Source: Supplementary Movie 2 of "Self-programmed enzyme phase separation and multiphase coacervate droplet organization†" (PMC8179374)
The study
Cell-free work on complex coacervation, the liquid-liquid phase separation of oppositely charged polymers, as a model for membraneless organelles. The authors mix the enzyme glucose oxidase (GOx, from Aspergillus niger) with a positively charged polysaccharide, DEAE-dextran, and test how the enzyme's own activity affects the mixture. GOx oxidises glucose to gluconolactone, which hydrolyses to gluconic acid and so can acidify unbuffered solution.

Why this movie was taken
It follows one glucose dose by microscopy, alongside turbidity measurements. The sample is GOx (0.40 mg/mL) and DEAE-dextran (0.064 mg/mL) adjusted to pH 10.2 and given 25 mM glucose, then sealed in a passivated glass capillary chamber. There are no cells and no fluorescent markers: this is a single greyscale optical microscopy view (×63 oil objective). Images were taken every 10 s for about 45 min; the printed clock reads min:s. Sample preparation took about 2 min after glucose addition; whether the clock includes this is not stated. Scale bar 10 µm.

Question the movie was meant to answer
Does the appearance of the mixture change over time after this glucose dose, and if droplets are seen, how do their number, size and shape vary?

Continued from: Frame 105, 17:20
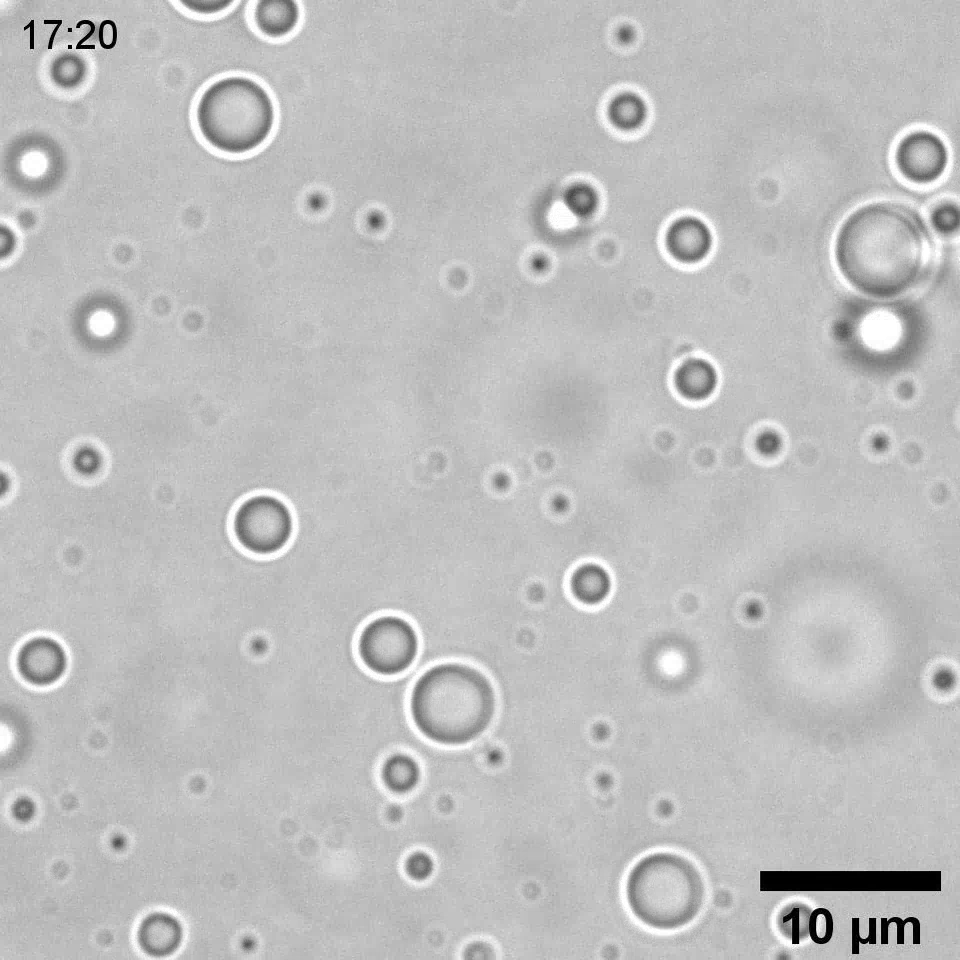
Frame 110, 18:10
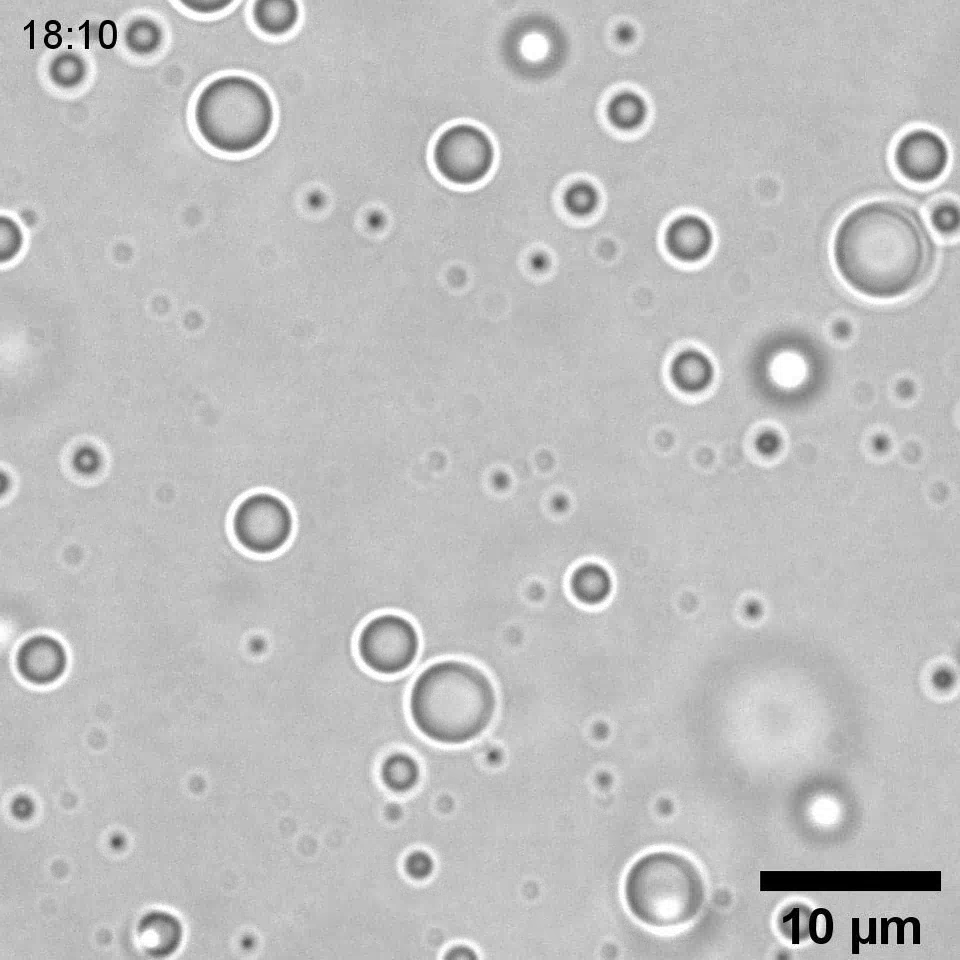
The coacervate now gives its first good sign of liquidity: a settled droplet about 2.3 µm wide appears to absorb the submicron body touching its rim. Both are distinct until 17:50. By 18:00 the small body is gone, and the larger one is round and displaced roughly 0.4 µm toward its place, while neighbours stay put. Interfacial tension would drive such a fusion, but joining so small a volume should barely move a free droplet's centre. The small body was probably pinned to the glass and pulled its neighbour across, although the larger droplet could simply have slid over and hidden it.

Settling continues. A ringed body at 17:50 becomes a sharp droplet about 3.2 µm wide by 18:00, and another of about 2 µm sharpens by 18:10. The droplet at the left margin looks larger, but it is partly out of view, so fusion and sideways movement cannot be separated. Nothing settled appears to dissolve, so GOx/DEAE-dextran pairing still holds.

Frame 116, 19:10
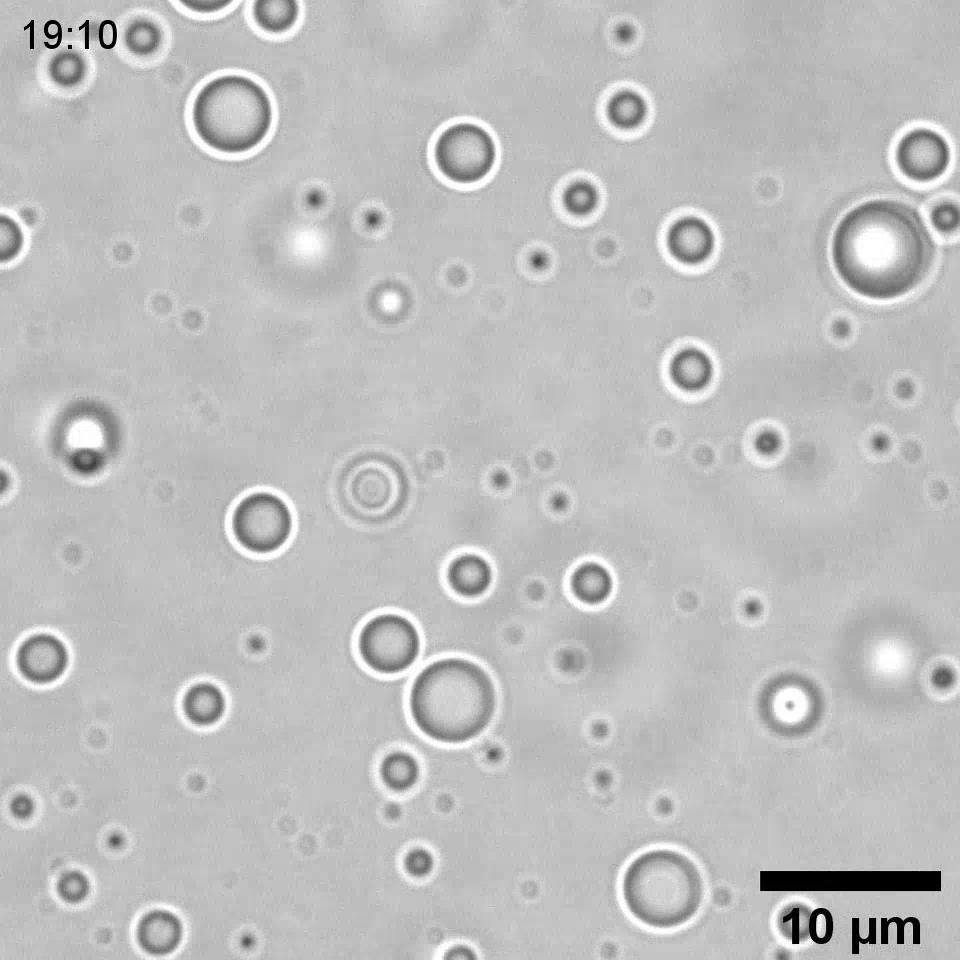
Coacervate is still raining onto the wall: three droplets land and stay put, about 1.6 µm wide at the lower left by 18:30, and about 2.2-2.3 µm wide by 18:50 and 19:00. The second was a bright-centred body about 1 µm away 10 s before it sharpened, another case of a suspended droplet caught just before contact. If the dense phase is about 5% heavier than water, a 2 µm droplet would sink only some 6-7 µm per minute, so these arrivals may have condensed many minutes ago, and say little about how fast GOx is making acid now.

Suspended droplets cross settled ones repeatedly, yet the settled ones reappear round and separate. The bright centre now on the largest droplet is therefore probably another such passer-by rather than an internal vacuole. No new fusion is visible, and width gains of about 0.1 µm cannot establish growth. Nothing settled dissolves, so GOx/DEAE-dextran attraction still holds.

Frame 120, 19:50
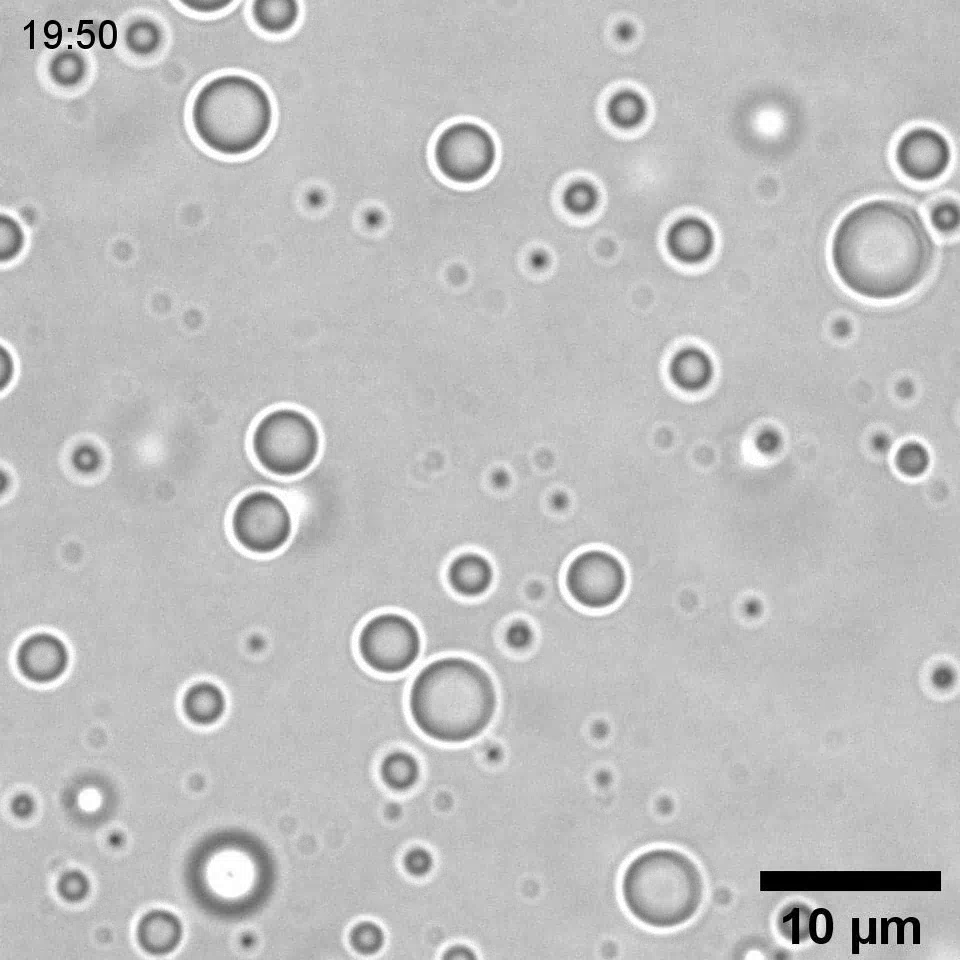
The coacervate now shows its best evidence of being liquid: a settled droplet right of centre, about 2.2 µm wide at 19:20, is one round droplet about 3.2 µm wide by 19:30, then holds that size. Its volume roughly triples, too much for condensation in 10 s, so it probably fused with an arriving droplet about 2.8 µm wide. A ringed, suspended body about 4 µm away at 19:20, gone by 19:30, is a candidate. Contact itself was not caught, but interfacial tension evidently restores a circle within 10 s. Coalescence can therefore enlarge droplets already on the wall, a clearer growth route than the slow uptake I proposed at 16:20.

Settling continues. One ringed body drifts about 4 µm towards a settled droplet and lands by 19:30, about 3.5 µm wide; a gap of about 1.3 µm keeps the pair separate, so contact is probably what limits fusion. Smaller droplets land by 19:20, 19:40 and 19:50. The largest droplet loses its bright centre by 19:20, supporting a passer-by. Nothing settled visibly dissolves.

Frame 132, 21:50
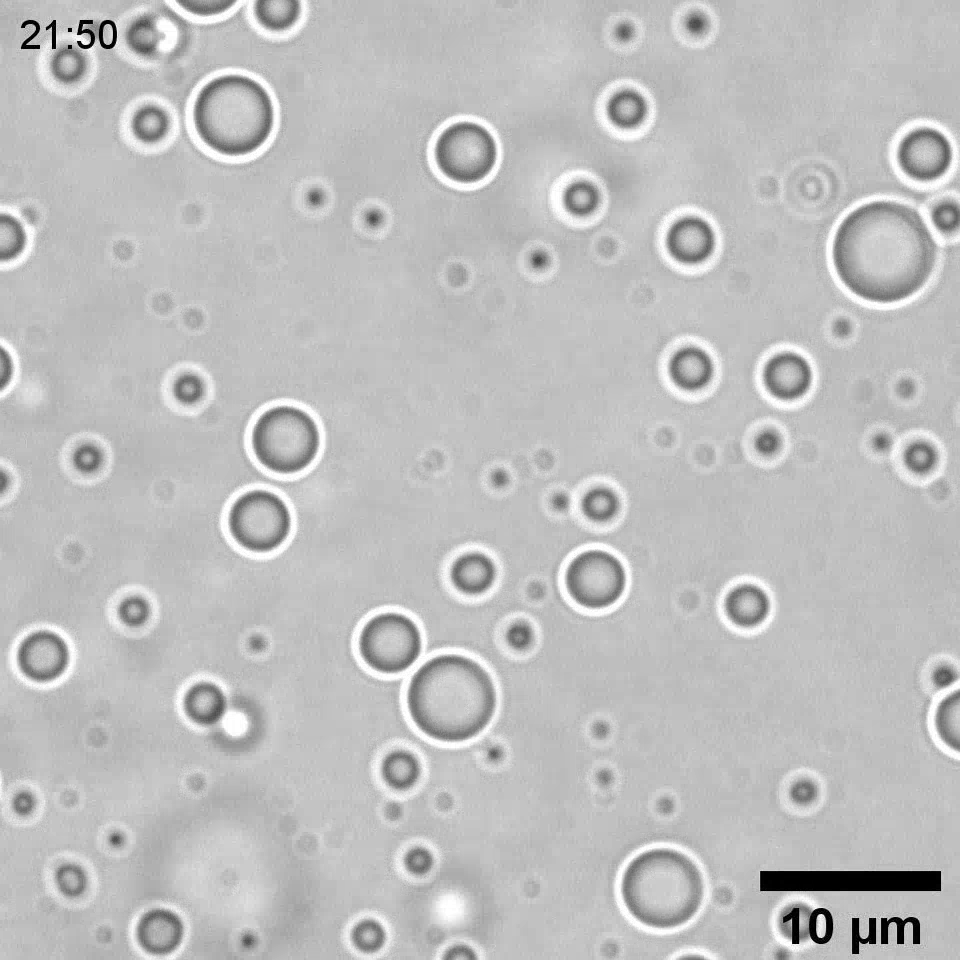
The coacervate is still settling on the wall, and one landing almost certainly involved a fusion. A body about 1 µm wide right of centre persists to 21:30, when a ringed, suspended droplet hangs about 3 µm away; at 21:40 a single round droplet about 2.4 µm wide occupies its place, shifted by less than 0.5 µm. The arrival probably absorbed it, although hiding it would look the same.

At least six other droplets wider than about 1.5 µm land between 20:10 and 21:50 and stay put. Proximity does not guarantee capture: a large ringed body at the left at 20:10 is gone by 20:30, so ringed droplets close to the wall can still escape. A droplet that lands by 21:10 less than 2 µm from a smaller body also stays separate from it.

The largest droplet widens by only about 0.1 µm, no more than several other large ones. A body overlaps its rim at 20:10, but no step in width follows, so it probably just passed. This gradual, shared widening fits slow GOx and polymer uptake or slight spreading on the glass better than a merger. A small lower-left body shifts about 0.4 µm and looks oval, perhaps pinned to glass. Nothing settled visibly dissolves, so pairing still holds.

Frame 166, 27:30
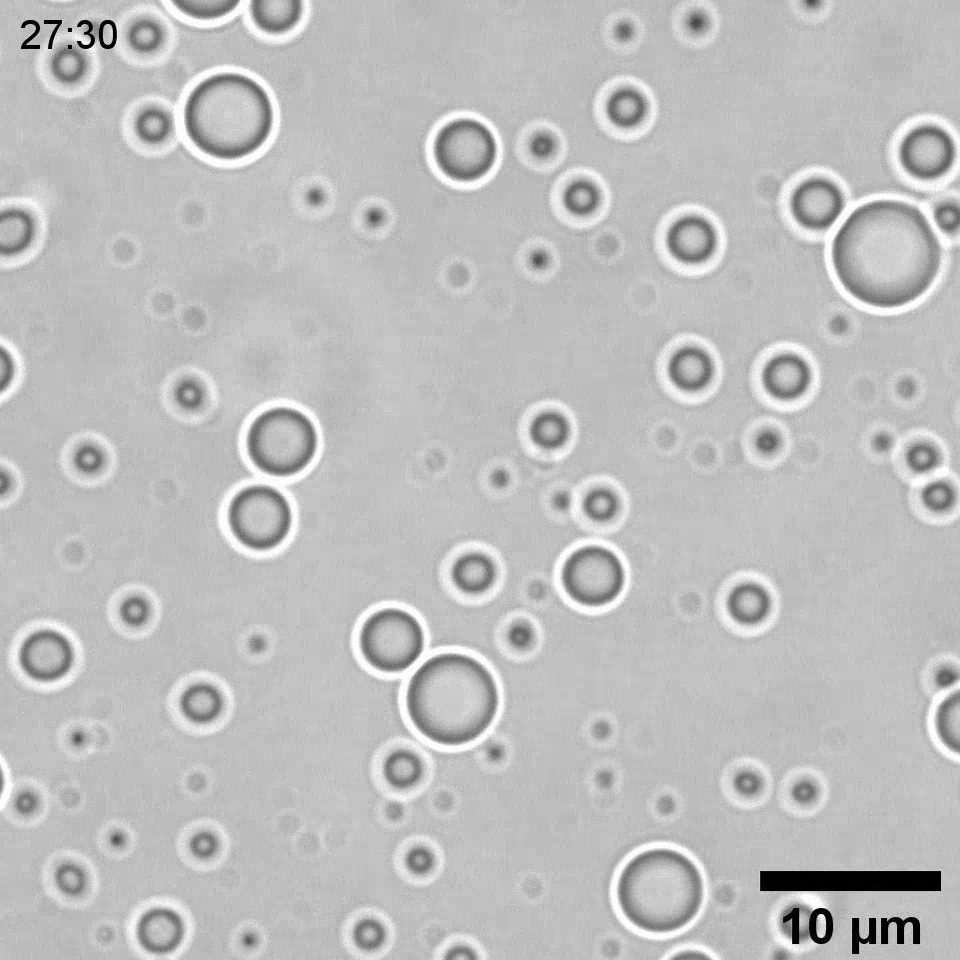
The coacervate is still settling, and where it touches the glass its liquid shape now seems constrained. The ringed body beside the largest droplet at 21:50 is a sharp droplet at almost the same place by 22:00, roughly 2.8 µm wide. It stays separate from the largest for the next five minutes, so near-contact alone does not cause fusion. Several smaller droplets also land and persist.

The droplet at the left margin fuses with the small body at its rim between 25:20 and 25:30: the body is gone and the droplet shifts about 0.5 µm toward its place. The product is slightly oval at once and still oval at 27:30, probably because pinning resists the pull of interfacial tension.

Widening now depends on size. The four largest droplets gain 0.2-0.4 µm, the upper-left one from about 4.4 to 4.8 µm, whereas droplets of 2.4-3.7 µm change by about 0.1 µm or less. Focus is not the cause, since faint bodies fixed to the glass look unchanged. Slow GOx/polymer uptake, small mergers and flattening onto the glass cannot be separated.

Fewer suspended bodies show by 26:30-27:30, perhaps because the reserve above is thinning. Nothing settled visibly dissolves, so pairing holds, though this cannot show whether acid production continues.

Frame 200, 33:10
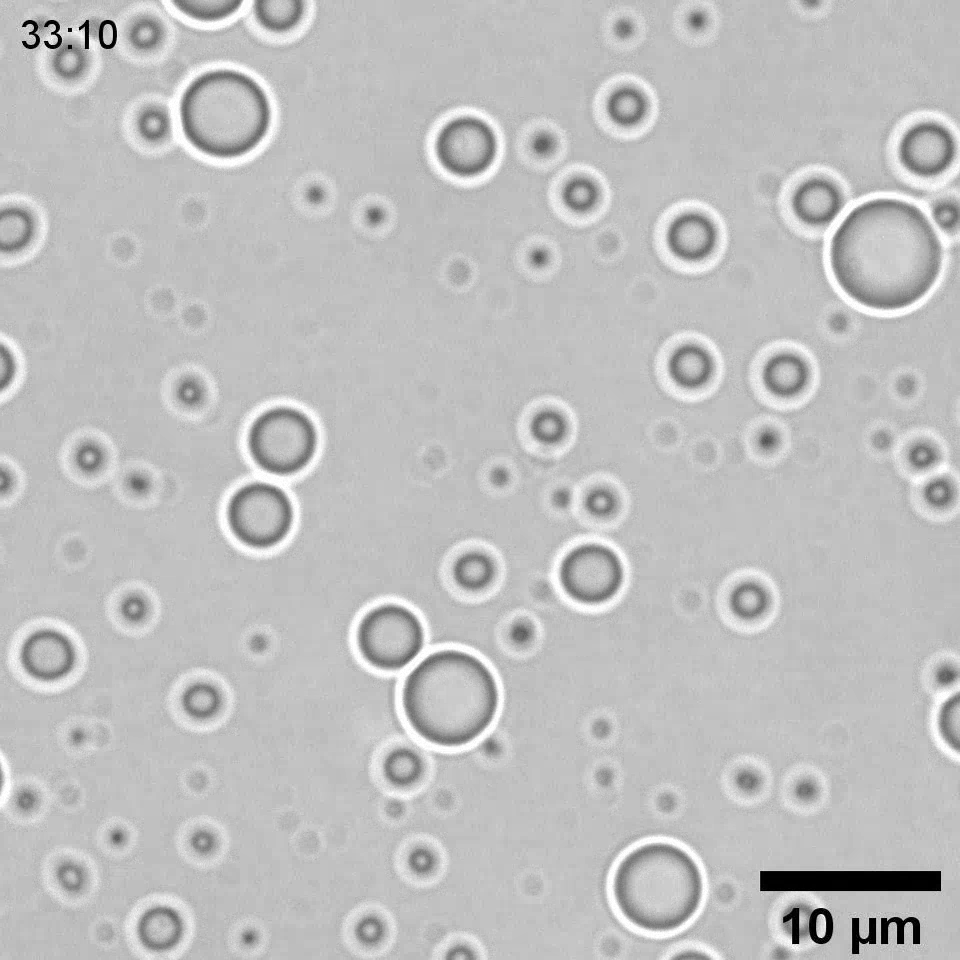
The coacervate has moved from active settling to near standstill. Only one clear newcomer lands, a body of about 1 µm left of the closely spaced pair, by 28:30, and it then stays put. Only a few suspended bodies still pass, the last by about 31:00, which supports my 27:30 idea that the reserve above is running out. Without new arrivals, no fusion is seen: even neighbours only a few tenths of a micron apart stay separate, probably pinned to the glass.

Beneath this stillness, droplets of different sizes begin to diverge. The largest widen by about 0.1-0.2 µm, one from 5.9 to 6.1 µm, while some droplets of 2.5-3.8 µm narrow by 0.1-0.2 µm and a few of the smallest, at the lower left and near the right edge, fade. Faint bodies fixed to the glass look unchanged, so this is not a focus change. It hints at Ostwald ripening, which my 16:20 note found unsupported; alternatively, pairing is starting to weaken and small droplets show it first, while the largest spread on the glass.

Most droplets persist, so pairing still holds overall. Acid production may have stalled, perhaps through oxygen shortage, or continue without crossing the dissolution threshold.

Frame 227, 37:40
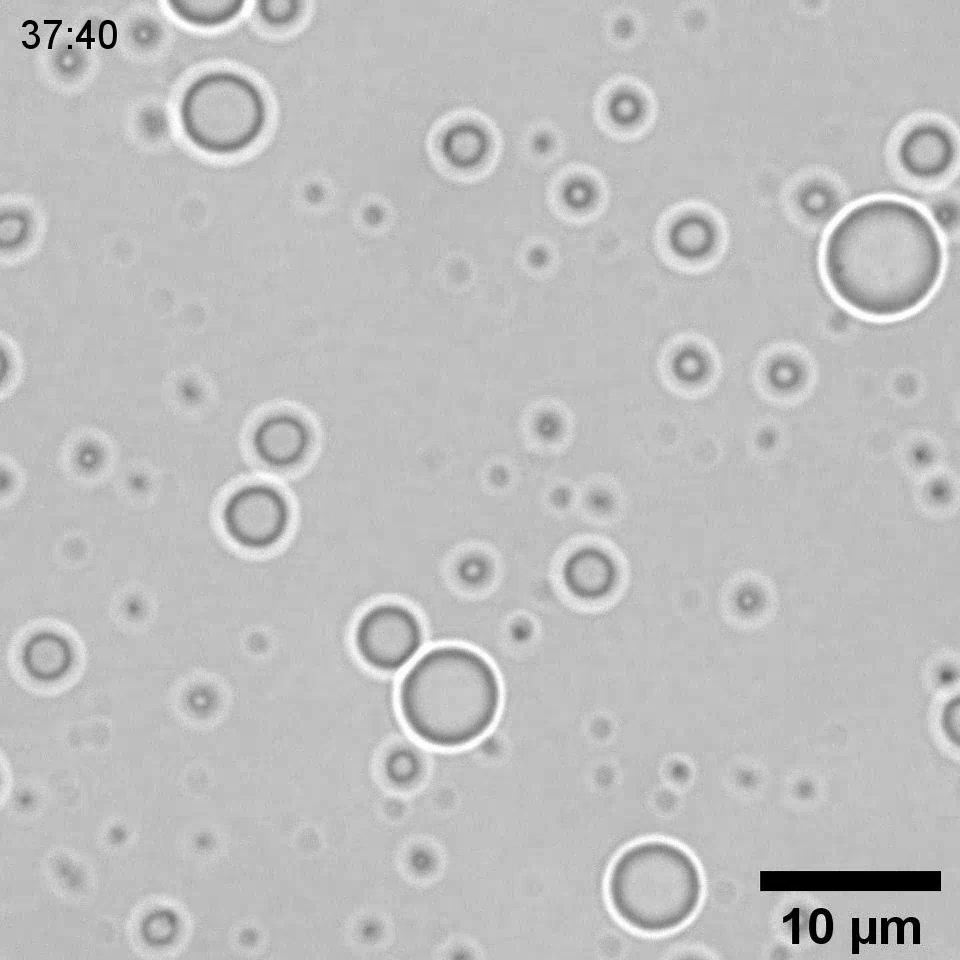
The standstill is ending: much of the settled coacervate is now losing material to the solution, while only its biggest droplets still widen. Small droplets fade first, and medium droplets shrink in place without fusing, already by 34:30 and faster by 37:40; three of about 3.3-3.7 µm fall to 2.4-2.9 µm. Meanwhile the largest widens from about 6.1 to 6.3 µm and the next from 5.2 to 5.4 µm, but a third, near 4.9 µm, gains less than 0.1 µm and has stopped.

Opposite changes rule out a simple focus shift and fit my 33:10 hint of Ostwald ripening. Size is not the whole story, though: the upper-left droplet, about 4.9 µm wide, shrinks to 4.6 µm, while two droplets near 3.5 µm hold almost steady. Edge contrast weakens even in droplets that still widen, so the dense phase may be getting thinner or more dilute, and some widening may be spreading. Losses in view seem to outweigh gains. Pairing is therefore probably weakening, as expected if continued acid formation brings GOx near its isoelectric point and strips its negative charge. This makes the stalled acid production I raised at 33:10 less likely, although pH is not measured here. One submicron body arrives by 34:00, so settling has not entirely stopped.

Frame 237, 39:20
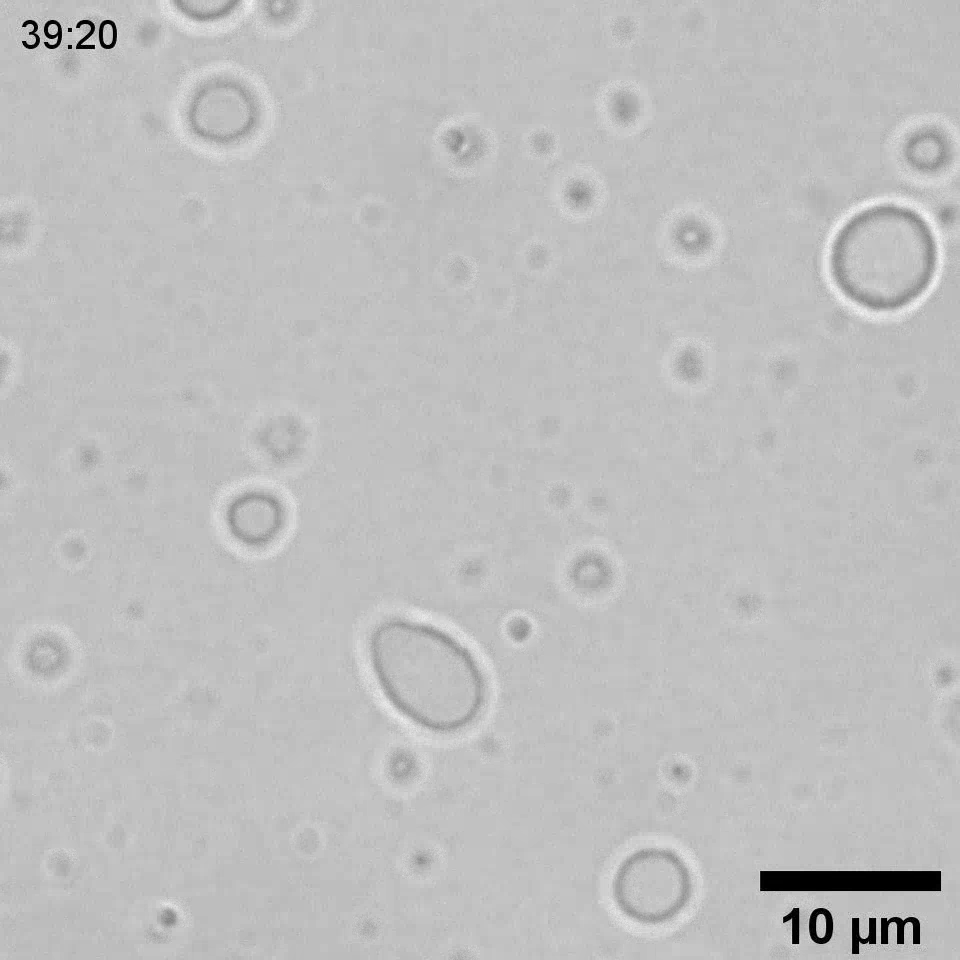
The coacervate is now dissolving throughout the view: even the largest droplet, still gaining at 37:40, shrinks from about 6.4 to 5.8 µm. Two others of about 5 µm lose 0.7-0.8 µm, and many smaller ones fade to ghosts in place. Ostwald ripening alone would keep feeding the largest, so GOx/DEAE-dextran pairing is probably failing everywhere, as expected if accumulated acid strips GOx's negative charge. Edge contrast also drops, suggesting a thinner or more dilute dense phase.

The coacervate also gives its clearest proof of liquidity. The touching droplets below centre, about 3.5 and 5.5 µm wide, are distinct at 38:00 and one smooth, egg-shaped body by 38:10. Growth of the larger probably closed the gap. The product stays oval for over a minute, unlike the 19:30 merger, probably because its rim is pinned to the glass while interfacial tension weakens. A few dark specks outlast the droplets around them and may be more resistant residue.

